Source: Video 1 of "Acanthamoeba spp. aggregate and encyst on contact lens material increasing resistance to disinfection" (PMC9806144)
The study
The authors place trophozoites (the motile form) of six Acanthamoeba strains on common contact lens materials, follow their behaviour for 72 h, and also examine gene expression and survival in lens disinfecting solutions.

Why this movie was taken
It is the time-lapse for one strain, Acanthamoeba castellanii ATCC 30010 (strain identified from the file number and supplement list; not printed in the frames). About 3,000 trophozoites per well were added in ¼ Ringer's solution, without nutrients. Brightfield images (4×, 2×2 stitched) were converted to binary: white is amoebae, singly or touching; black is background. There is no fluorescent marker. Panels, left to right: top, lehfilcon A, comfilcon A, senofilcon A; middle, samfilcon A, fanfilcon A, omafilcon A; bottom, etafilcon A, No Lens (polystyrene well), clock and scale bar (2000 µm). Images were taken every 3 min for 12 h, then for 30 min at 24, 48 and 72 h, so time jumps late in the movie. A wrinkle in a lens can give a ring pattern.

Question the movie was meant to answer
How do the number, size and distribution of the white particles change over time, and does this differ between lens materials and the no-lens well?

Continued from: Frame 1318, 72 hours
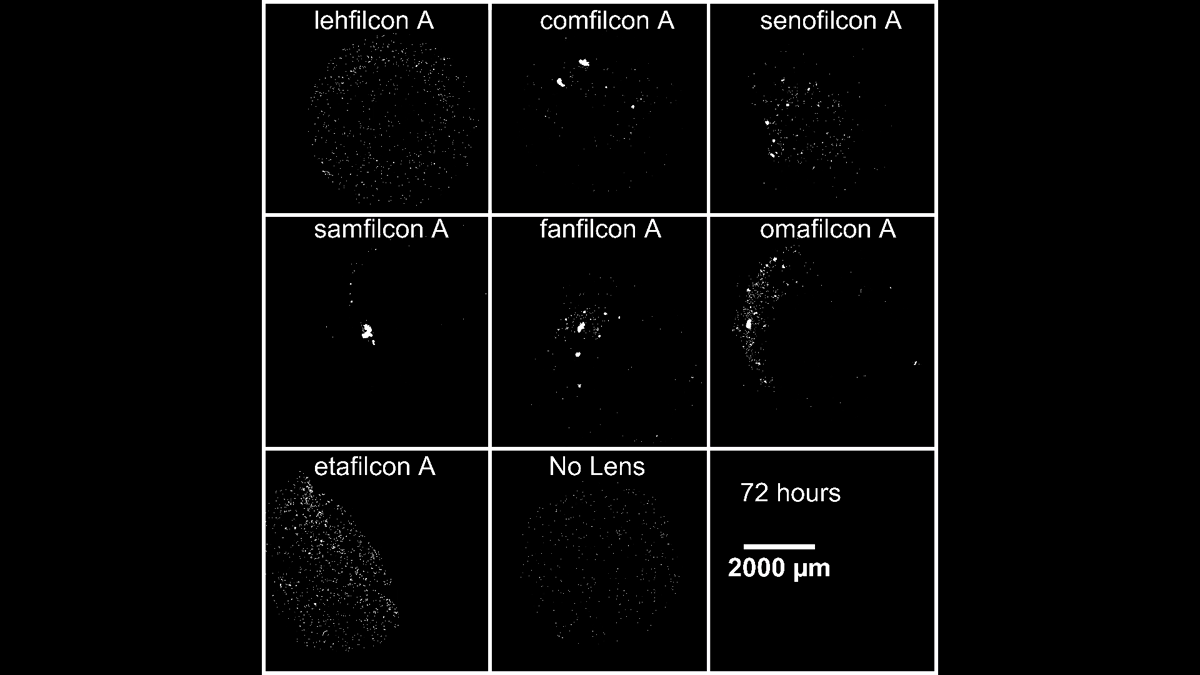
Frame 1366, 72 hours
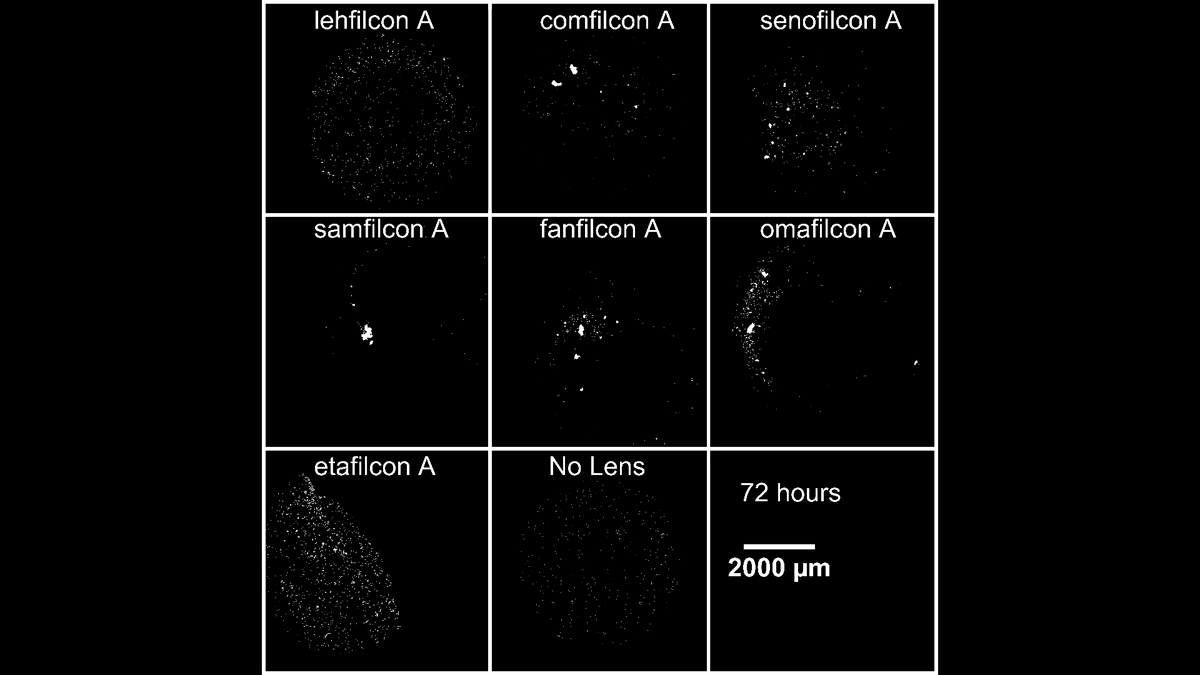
The amoebae still build and rearrange clumps at 72 hours, so enough cells probably remain motile and adhesive; if encystment has begun, it has not stopped this. In other work, this genotype keeps some movement for 72 hours with or without food (PMC12626805). On omafilcon A, scattered small particles at the upper rim gather into one compact clump about midway through this 30-minute session. It then moves along the rim toward the main mass without reaching it. Local gathering suggests adhesive crawling cells, while the shared drift could be sliding.

Comfilcon A's two large clumps close from roughly 850 to 600 µm and turn, but stay separate. Samfilcon A's satellite stays beside its lobed mass across a narrow gap without merging, so contact range alone does not bring quick fusion. Fanfilcon A's main mass rotates within a persistent halo, without clear recruitment or shedding, and senofilcon A's small clumps mostly persist.

Lehfilcon A, etafilcon A and no-lens cells remain essentially unclumped. Aggregation therefore differs persistently between these wells, but lens shape, movement and unequal visible density keep material chemistry from being isolated as the cause.

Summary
Acanthamoeba castellanii trophozoites crawl by actomyosin-driven pseudopods and grip whatever they touch, so whether they disperse or aggregate probably depends on the balance between cell–lens and cell–cell adhesion. At 00:00 they are scattered in every well. During the first hour, late-settling cells are gathered into bands and rings on most lenses, probably by sliding on curved or wrinkled surfaces. From about 01:00, neighbours on comfilcon A, senofilcon A, fanfilcon A and later samfilcon A hold together as clumps, which by 02:27 bead the rings. These clumps recruit loose cells, fuse and often round up, leaving fewer, larger masses by 08:12. Omafilcon A aggregates mainly along its rim. Fusion slows by 12:00, but masses still move, turn and sometimes join through 72 hours; senofilcon A's clumps shrink after 24 hours. Lehfilcon A, etafilcon A and no-lens cells stay essentially dispersed. Visible particles in these dispersed wells roughly double within 12 hours, through settling, separation, arrival or possibly division, and then fall by more than a third between 24 and 72 hours. Cyst formation cannot be judged.

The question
Partly answered. Size and distribution clearly differ between wells: comfilcon A, senofilcon A, fanfilcon A and samfilcon A change from many specks to fewer, larger particles, omafilcon A does so mainly at its rim, and lehfilcon A, etafilcon A and the no-lens well keep many small, scattered ones. The 00:00, 02:27, 08:12, 24- and 72-hour frames show this. Particle number rises at first on most lenses, mostly through settling or detection, then falls where clumps form; it does not count cells, because clumps hide them. Without a lens it climbs from about 175 to 410 by 11:12, then drops to about 225 by 72 hours. Material chemistry is not isolated as the cause: each material appears in one well here, lens shape and movement vary, visible densities differ, and long intervals are unrecorded. The paper's other movies support a real surface effect: two other strains also clump on comfilcon A and stay dispersed on lehfilcon A, and a clump moved from comfilcon A to lehfilcon A loses most of its cells within about an hour.

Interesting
1. Crowding did not ensure clumping: lehfilcon A's marginal band, holding about three quarters of its cells at 01:06, spread evenly by 08:12, and dense etafilcon A stayed unclumped. Strong lens grip may outcompete cell–cell adhesion. Sure of the pattern, unsure of the cause. Test: flat, replicate discs at equal cell density, with wash-off assays and pair-contact times.

2. Whole clumps travelled, reversed and rotated, as on omafilcon A (10:21–11:00) and fanfilcon A (48 hours). The fastest, about 25–30 µm/min, outpace typical reported single-cell crawling of about 12 µm/min (PMC8398851), so some travel is probably passive. Sure of the movement, unsure of the driver. Test: track beads fixed to the lens and floating in the fluid, with and without actin or myosin inhibitors.

3. Senofilcon A's clumps lost nearly half their area by 48 hours as loose cells increased, suggesting reversible adhesion, perhaps linked to starvation. Low-to-moderate confidence, since focus and lens movement could contribute. Test: continuous three-dimensional imaging of labelled cells, with and without food, plus a cellulose stain for cysts.

4. Unfed no-lens cells more than doubled in number in view by 11:12, crowding one margin first. Arrival from outside the imaged disc seems likelier than division. Sure of the rise, unsure of its source. Test: whole-well imaging with division tracking.

